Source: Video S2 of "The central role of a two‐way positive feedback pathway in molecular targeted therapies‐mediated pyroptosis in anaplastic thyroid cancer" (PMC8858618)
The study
The authors test apatinib (a VEGFR2 inhibitor) and melittin (a bee venom peptide), alone and combined, on human anaplastic thyroid cancer cell lines and mouse xenografts, and ask whether and how the drugs affect growth and survival of the tumour cells.

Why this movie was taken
It accompanies the still images of cell morphology under each treatment. It shows cultured C-643 cells, a human anaplastic thyroid cancer line, given both drugs (label "C-643 Apa+Mel"). The companion video shows another line, CAL-62. For the related figure the doses were 20 µM apatinib and 1 µg/ml melittin for C-643; the movie's own doses are not stated separately. Single panel, greyscale transmitted light (the paper says phase contrast, bright field), no fluorescent marker or dye. The printed clock runs from 00:00:00 to 03:10:00, read as hours:minutes:seconds. Whether zero is the moment of drug addition is not stated. No scale bar; no untreated control in this movie.

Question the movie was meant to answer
Does the morphology of C-643 cells change over about three hours with the two drugs together, and if so, how and when?

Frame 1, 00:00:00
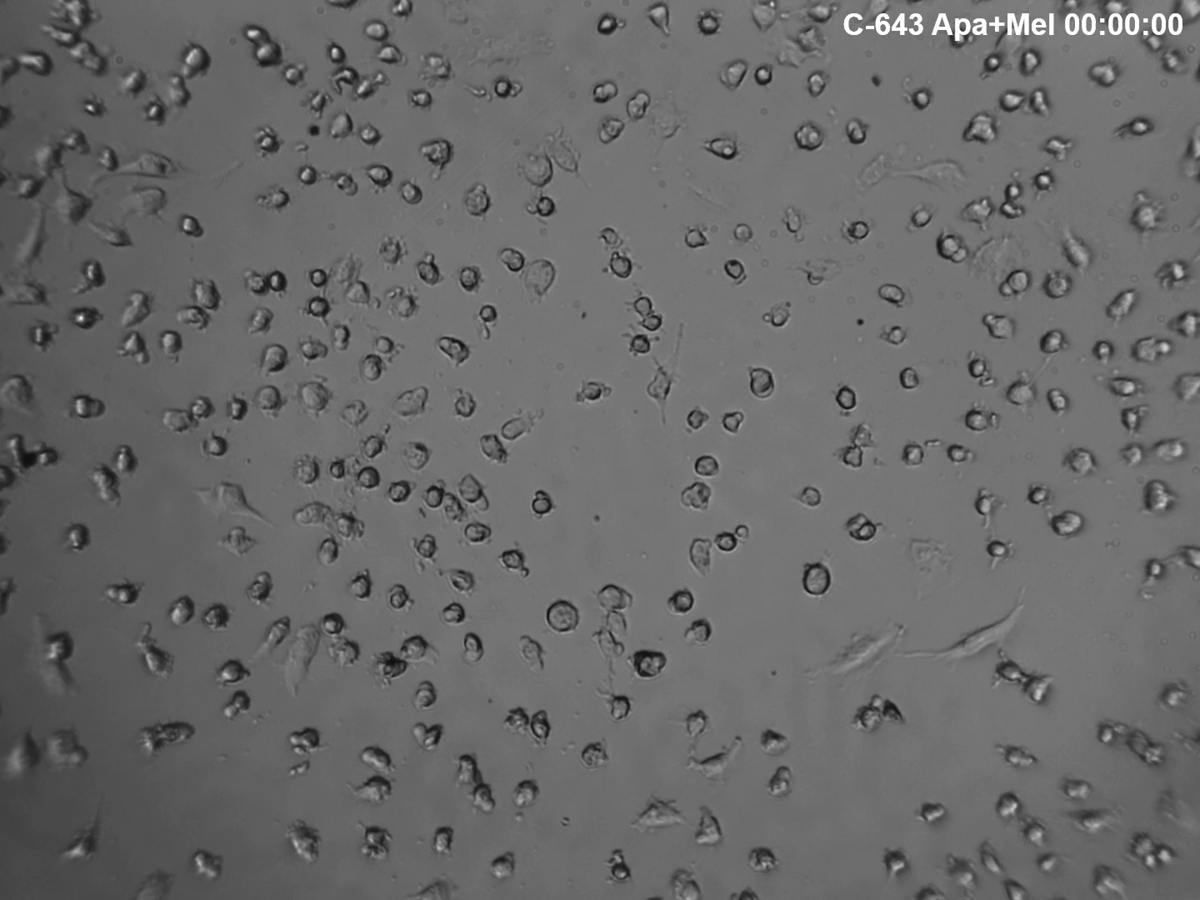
C-643 cells are adherent anaplastic thyroid cancer cells. When healthy, such cells usually lie flat, held by integrin adhesions and stretched by actin, and they keep their volume steady by pumping ions across an intact membrane. The two drugs could strike both systems. Apatinib blocks the VEGFR2 kinase and so its growth and survival signals; melittin, an amphipathic peptide, inserts into lipid bilayers and at sufficient dose makes them leaky. The experiment asks what the pair does to cell shape, which can hint at the mode of response: shrinkage and fragmentation would suggest apoptosis, whereas swelling with a ballooning membrane would suggest lytic death, such as pyroptosis or direct membrane damage.

At clock zero most cells are already poorly spread. They sit singly or in small groups as compact, refractile bodies, many with short spikes or ragged edges that are probably filopodia, retraction fibres or small blebs. Only a minority remain flat and spindle-shaped with long processes, and a few are smooth and round. This rounding could reflect recent plating, incomplete spreading or drug exposure already under way; without a control or a known addition time, the frame cannot decide. Few cells show large, clear balloons, so overt swelling is not yet widespread.

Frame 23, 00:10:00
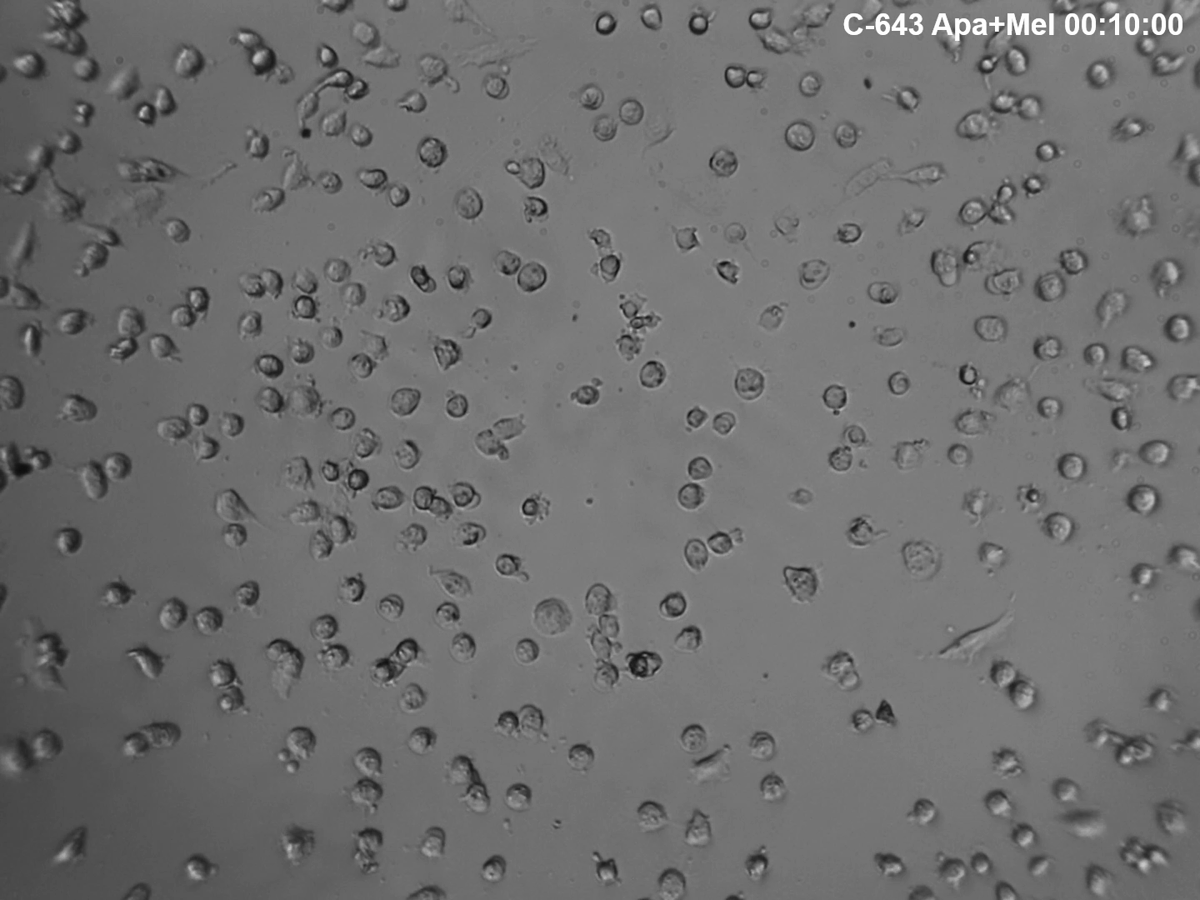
The C-643 cells are rounding up. Within ten minutes many angular, spiky cells have become smoother and rounder, with paler bodies and visible granular contents. Compact cells that can be followed gain only about 3% in outline area at the median, a quarter of them more than 10%, so general water uptake is not shown. The large round cell near the centre has widened and lost its sharp, refractile rim, as expected if it is flattening onto the dish or its cytoplasm is being diluted; a slight focus shift could add to the paling.

Melittin is the likelier driver of so fast a change. In other cancer lines it causes swelling and blebbing within a minute, at 20 µg/ml (PMC6797111), although the related figure here used only 1 µg/ml. Loss of VEGFR2 survival signalling usually acts over hours. Rounding alone could also come from weakened adhesion and cortical contraction. The whole field drifted by about a third of a cell width, so most of the apparent movement says little about the cells' hold on the dish.

The response is uneven: a few cells remain small and knobbly with blebs, and some spindles persist. Large clear balloons are still not widespread, so lysis is not shown. Rounding instead of spreading weakens recent plating as the explanation for the starting shapes.

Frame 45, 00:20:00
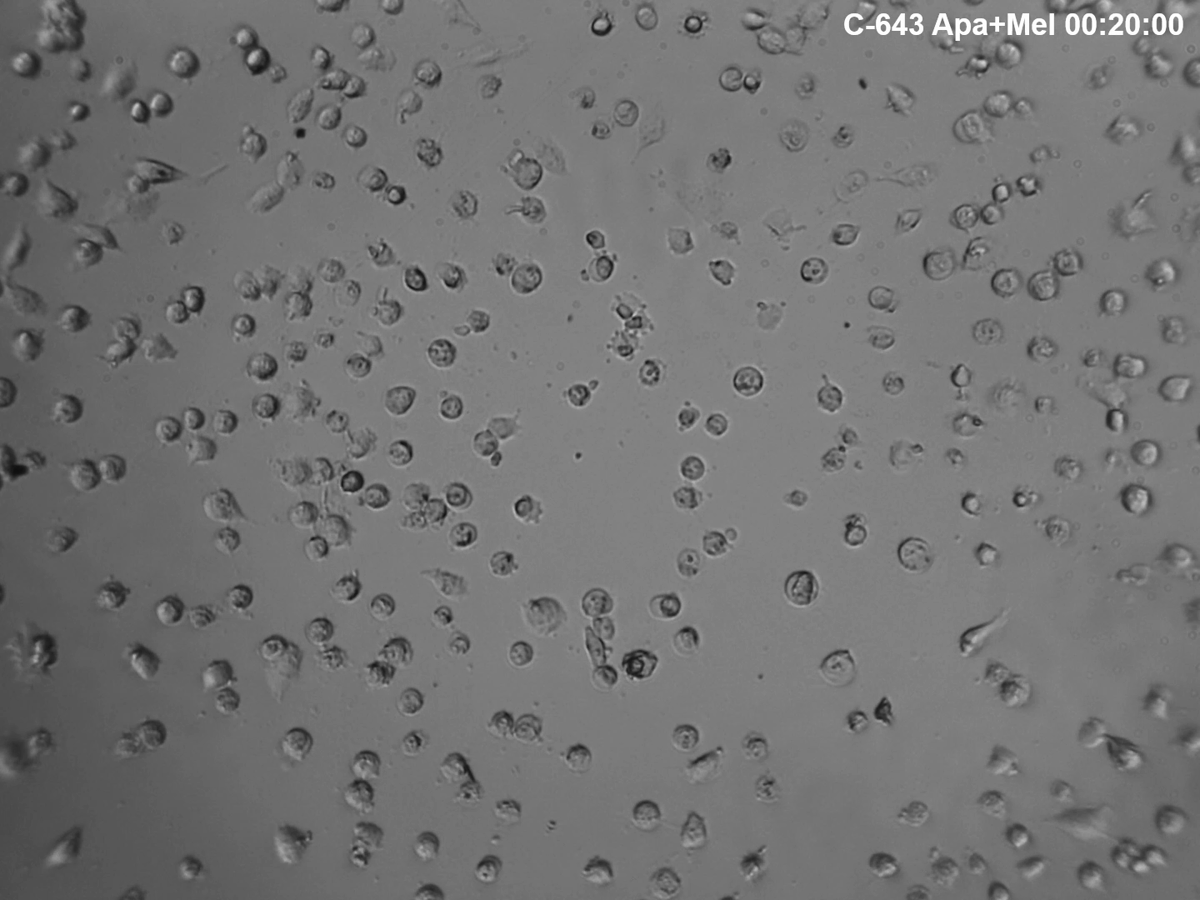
The C-643 cells are taking different courses: many still exchange spread or angular shapes for round ones, while some flatten. The large angular cell right of centre has become a smooth sphere with distinct internal structures, its ragged neighbour above and to the right has also smoothed, and the long spindle nearby has pulled in its processes to a teardrop. Loss of adhesion plus contraction of cortical actin would explain this, and early water entry through melittin-damaged membranes may contribute; outline alone cannot separate them.

The large round cell near the centre has instead become an angular, frilled disc, and several cells toward the right edge and in the left-hand cluster lie flatter, paler and more ragged than at clock zero. Active spreading, which needs working actin and adhesion, could do this, or the cell could sag because its cortex has lost tension.

The first clear caps have formed. A dark cell near the lower centre carries one beside its dense body, and smaller ones sit on a cell left of the upper centre and on another above the left-hand cluster. Membrane lifting off the cortex under internal pressure would produce them. They are few, so widespread lysis is not shown.

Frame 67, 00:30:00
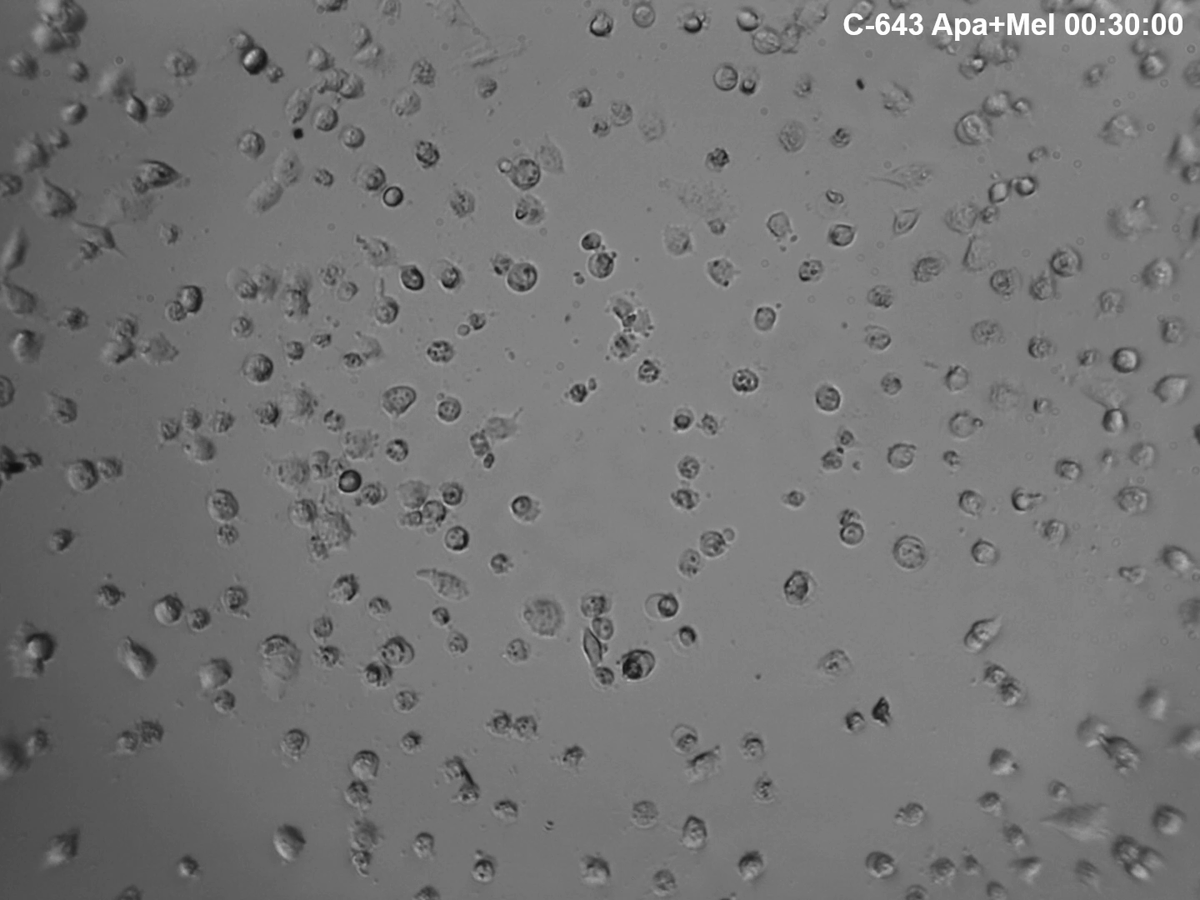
The first broad wave of collapse is under way: within ten minutes several smooth C-643 cells have become smaller, granular, uneven bodies. A large smooth cell lower right of centre and several round cells toward the upper right show it clearly. Contraction of the cortex with blebbing, or a membrane that failed and lost volume, could produce this. Other cells are still pulling in their attachments: right of centre, the teardrop cell has shortened its tail further, and several spiky cells have withdrawn their protrusions into rounder bodies.

A third group does the opposite. In the left-hand cluster and just above it, cells that were compact at clock zero now lie as broad, pale, ragged sheets. Working actin could be spreading them, or a slack cortex could be letting them sag.

The clear cap near the lower centre has grown to about the width of its dense body, and a second cell below it carries a smaller one. Above the left-hand cluster, another cap has grown into a pale balloon beside a dense body. Such blisters form when membrane lifts off the cortex under internal pressure, probably helped by melittin damage. They are too few to establish lytic death, and apatinib's share cannot be separated here.

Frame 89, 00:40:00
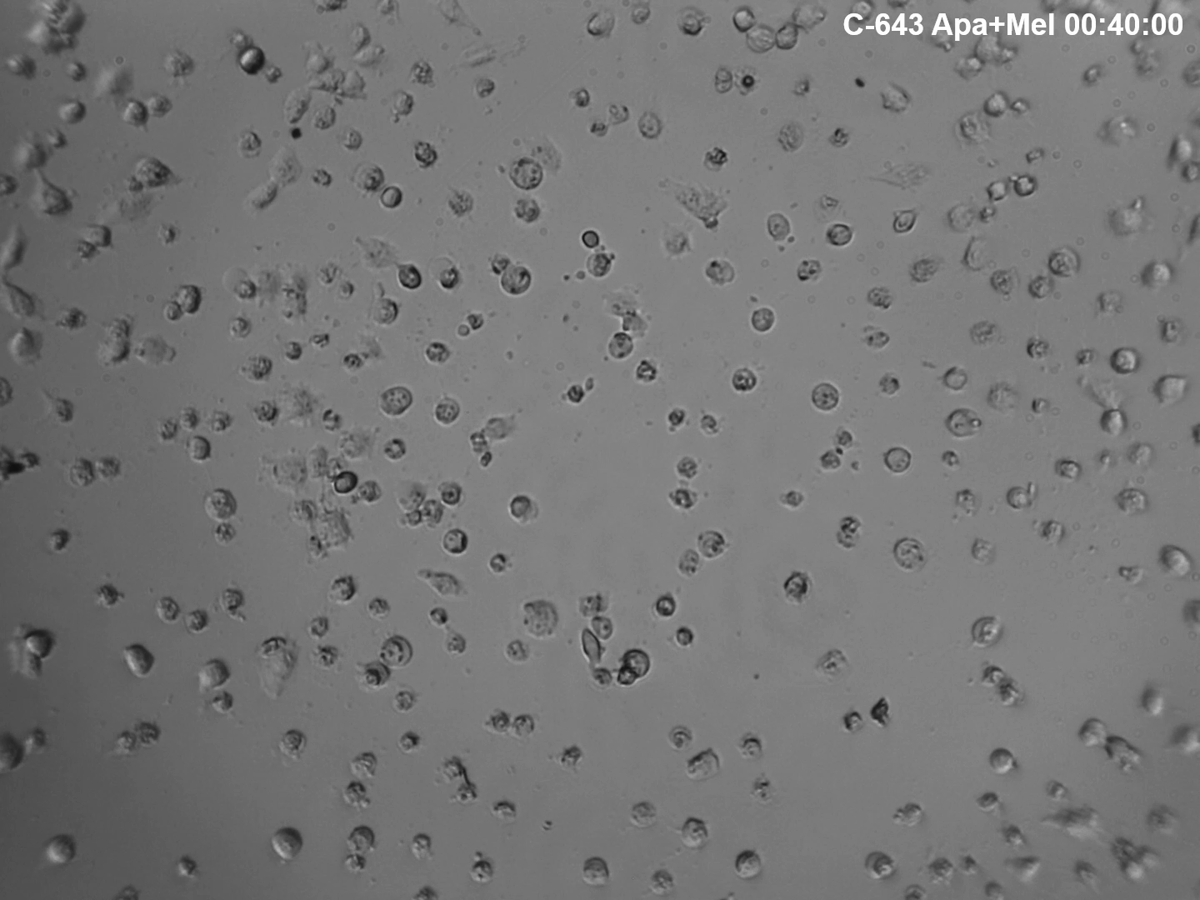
Collapse is spreading through the C-643 cells, while their clear blisters follow more than one course. The blistered cell near the lower centre has lost nearly all of its cap, leaving a compact, dark body, and capped cells below it have lost theirs too. Either the membrane was pulled back, or the blister burst or detached; ten-minute sampling cannot tell which. The balloon above the left-hand cluster and the cap left of the upper centre, both begun by 00:20, have instead persisted, and the latter is larger and clearer. A cell near the middle has exchanged a ragged fringe for a smooth, pale cap. All fit local membrane-cortex detachment under pressure, probably favoured by melittin; since the bodies beside several caps are compact and dense, a blister may accompany collapse rather than recovery.

Several more smooth cells, especially right of centre, are now small and knobbly. Rounding also continues, as the teardrop cell at lower right and a ragged cell above centre become nearly spherical. In the left-hand cluster, the flattened cells remain broad, pale sheets. A few spindles persist, and widespread ballooning is still absent.

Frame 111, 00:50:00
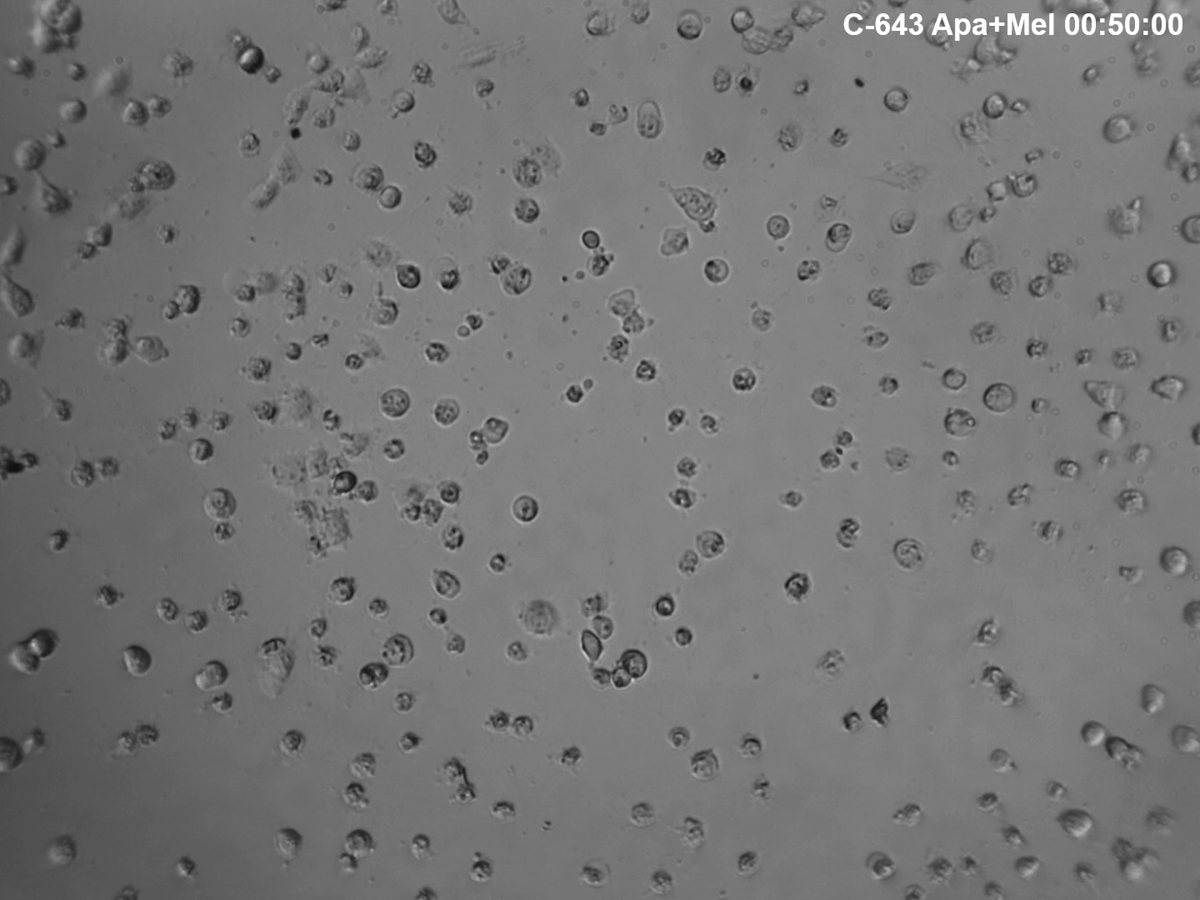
Many C-643 cells follow a common two-step path, each on its own timing: they round into a smooth sphere, then collapse to a smaller, rougher body. Entering the first step, a ragged spread cell above centre has become a smooth teardrop, the spindle left of centre has pulled in to a lemon shape, and a flat granular cell to the right is now a large clear-edged sphere. That last cell was compact at clock zero and flattened in between, so flattening can be reversed and was not its end state. The cell near the middle that carried a pale cap is now a uniform sphere.

In the second step, several smooth spheres right of centre have turned granular and knobbly within ten minutes, and one has also lost its crisp rim and gone pale. Melittin-damaged membrane failing and releasing contents would explain this, but contraction with blebbing could too; no dye reports membrane integrity. Rounding and collapse are therefore probably successive stages, preceded in some cells by temporary flattening. A few cells remain spread, and large persistent balloons are still uncommon.

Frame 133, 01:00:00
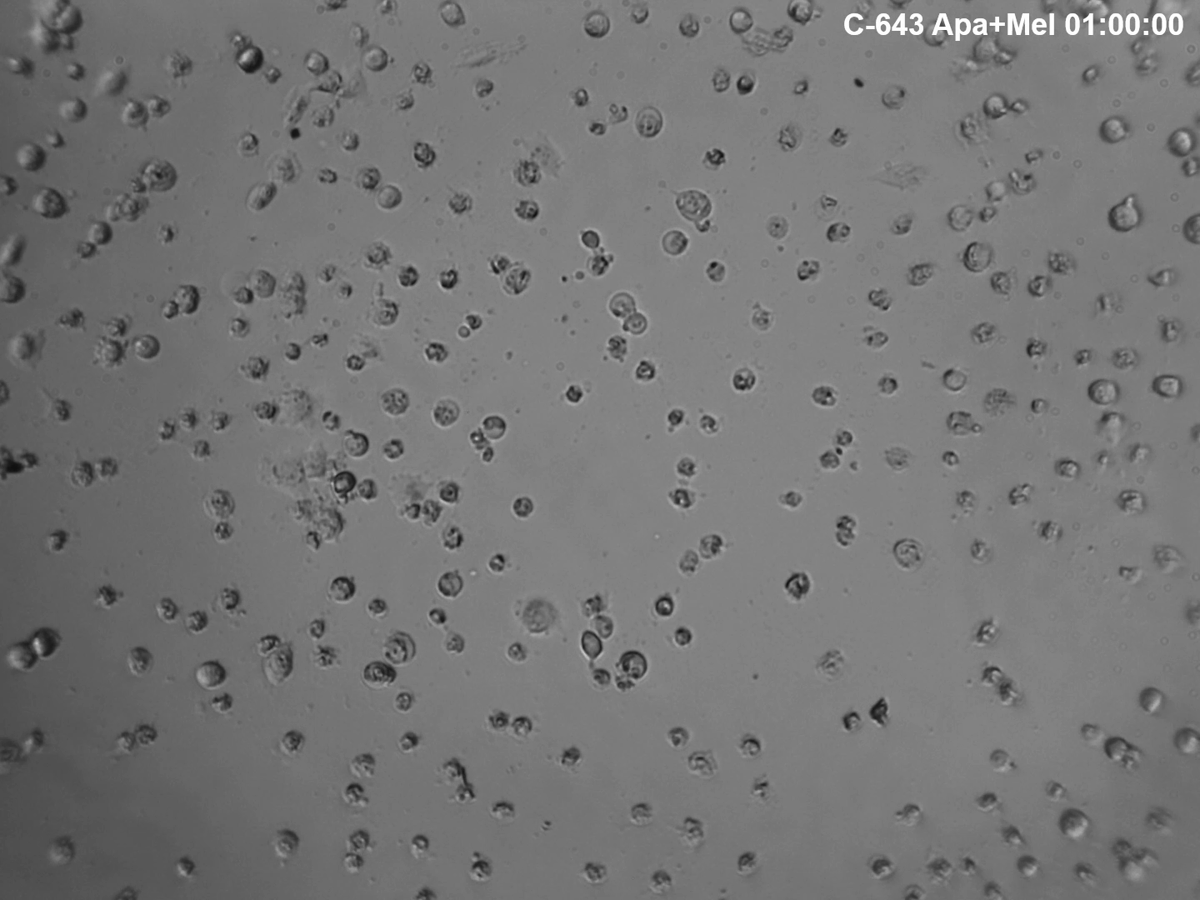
The C-643 cells now complete the round-then-collapse path in cells I can follow. The sphere near the middle, which wore a pale cap at 40 minutes, has shrunk to a compact, dark, rough body, and the large clear-edged sphere to the right has become a pale, grainy remnant without a rim. A bright round cell near the right edge has likewise lost its smooth outline and turned grainy.

Such abrupt loss of the rim, with shrinkage or fading, suggests that the membrane ruptured and cytosol leaked out, probably through melittin damage. This strengthens the case for lytic death over apoptosis, which usually blebs and fragments more slowly, but without a dye it is not proven.

Fresh cells are still entering the first step: the teardrop above centre and its neighbour, a touching pair below them and a triangular cell at right have all become rounder. The clear cap left of the upper centre, present since 00:20, has vanished around a compact, dark body, while the balloon above the left-hand cluster remains.

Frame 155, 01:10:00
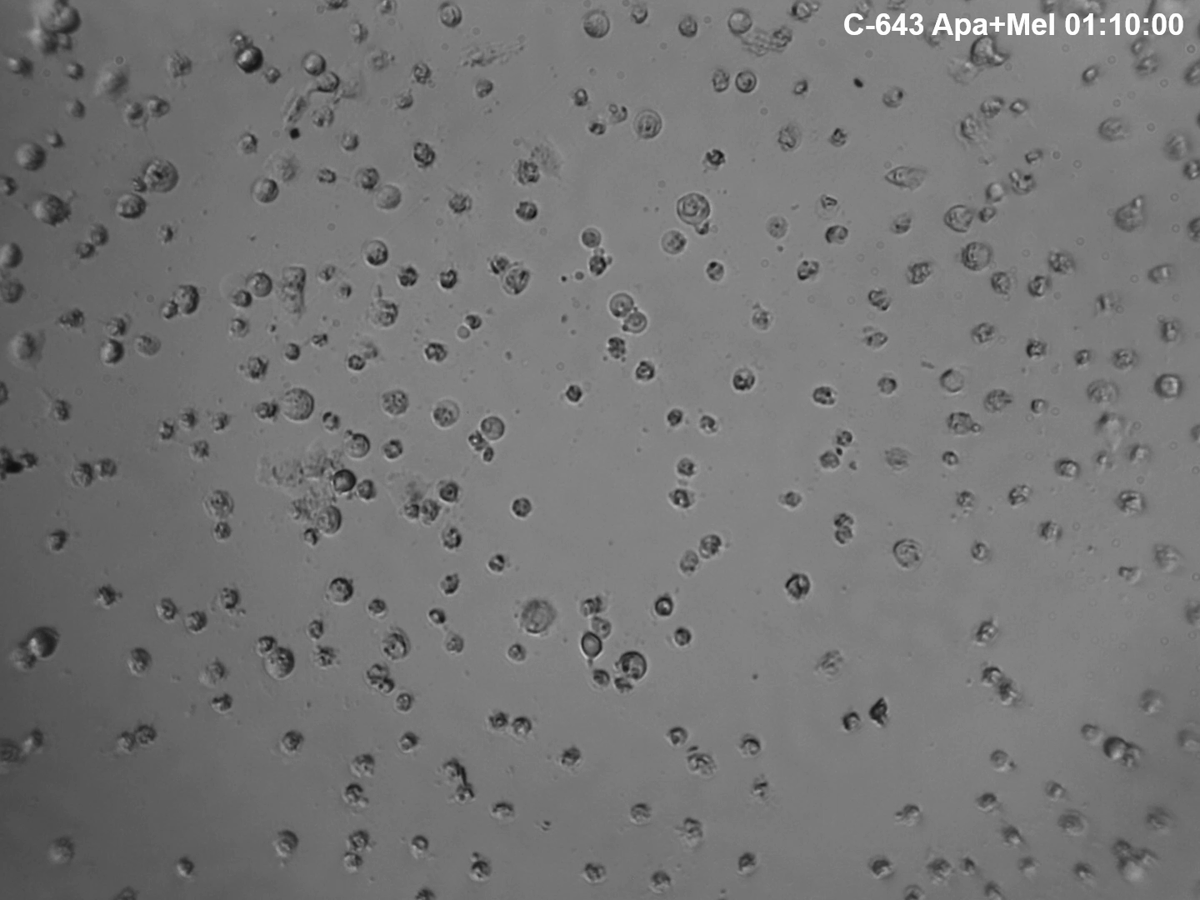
The C-643 cells keep failing at the second step, probably because their membranes can no longer hold in cytosol. Along the right side, several bright, smooth spheres have turned pale and grainy within ten minutes, and the one with a pointed bleb has become rough and dull. A neighbouring sphere keeps its crisp rim, so defocus cannot explain this. Some of these cells stay nearly as wide as before, whereas many earlier ones shrank to compact, dark bodies; the shared feature is loss of the smooth rim rather than a fixed change in width or contrast. Melittin pores or a regulated lytic pathway could both produce it.

Other cells are still entering the first step. Left of centre, a flat ragged cell has rounded into a large sphere, and a neighbour in the flattened cluster below it has also rounded. Both had flattened from compact shapes earlier, so they too were capable of reversing it.

Most cells that collapsed earlier barely change and do not visibly break into fragments, which makes collapse look terminal and argues against classical apoptosis, though it does not prove lysis.

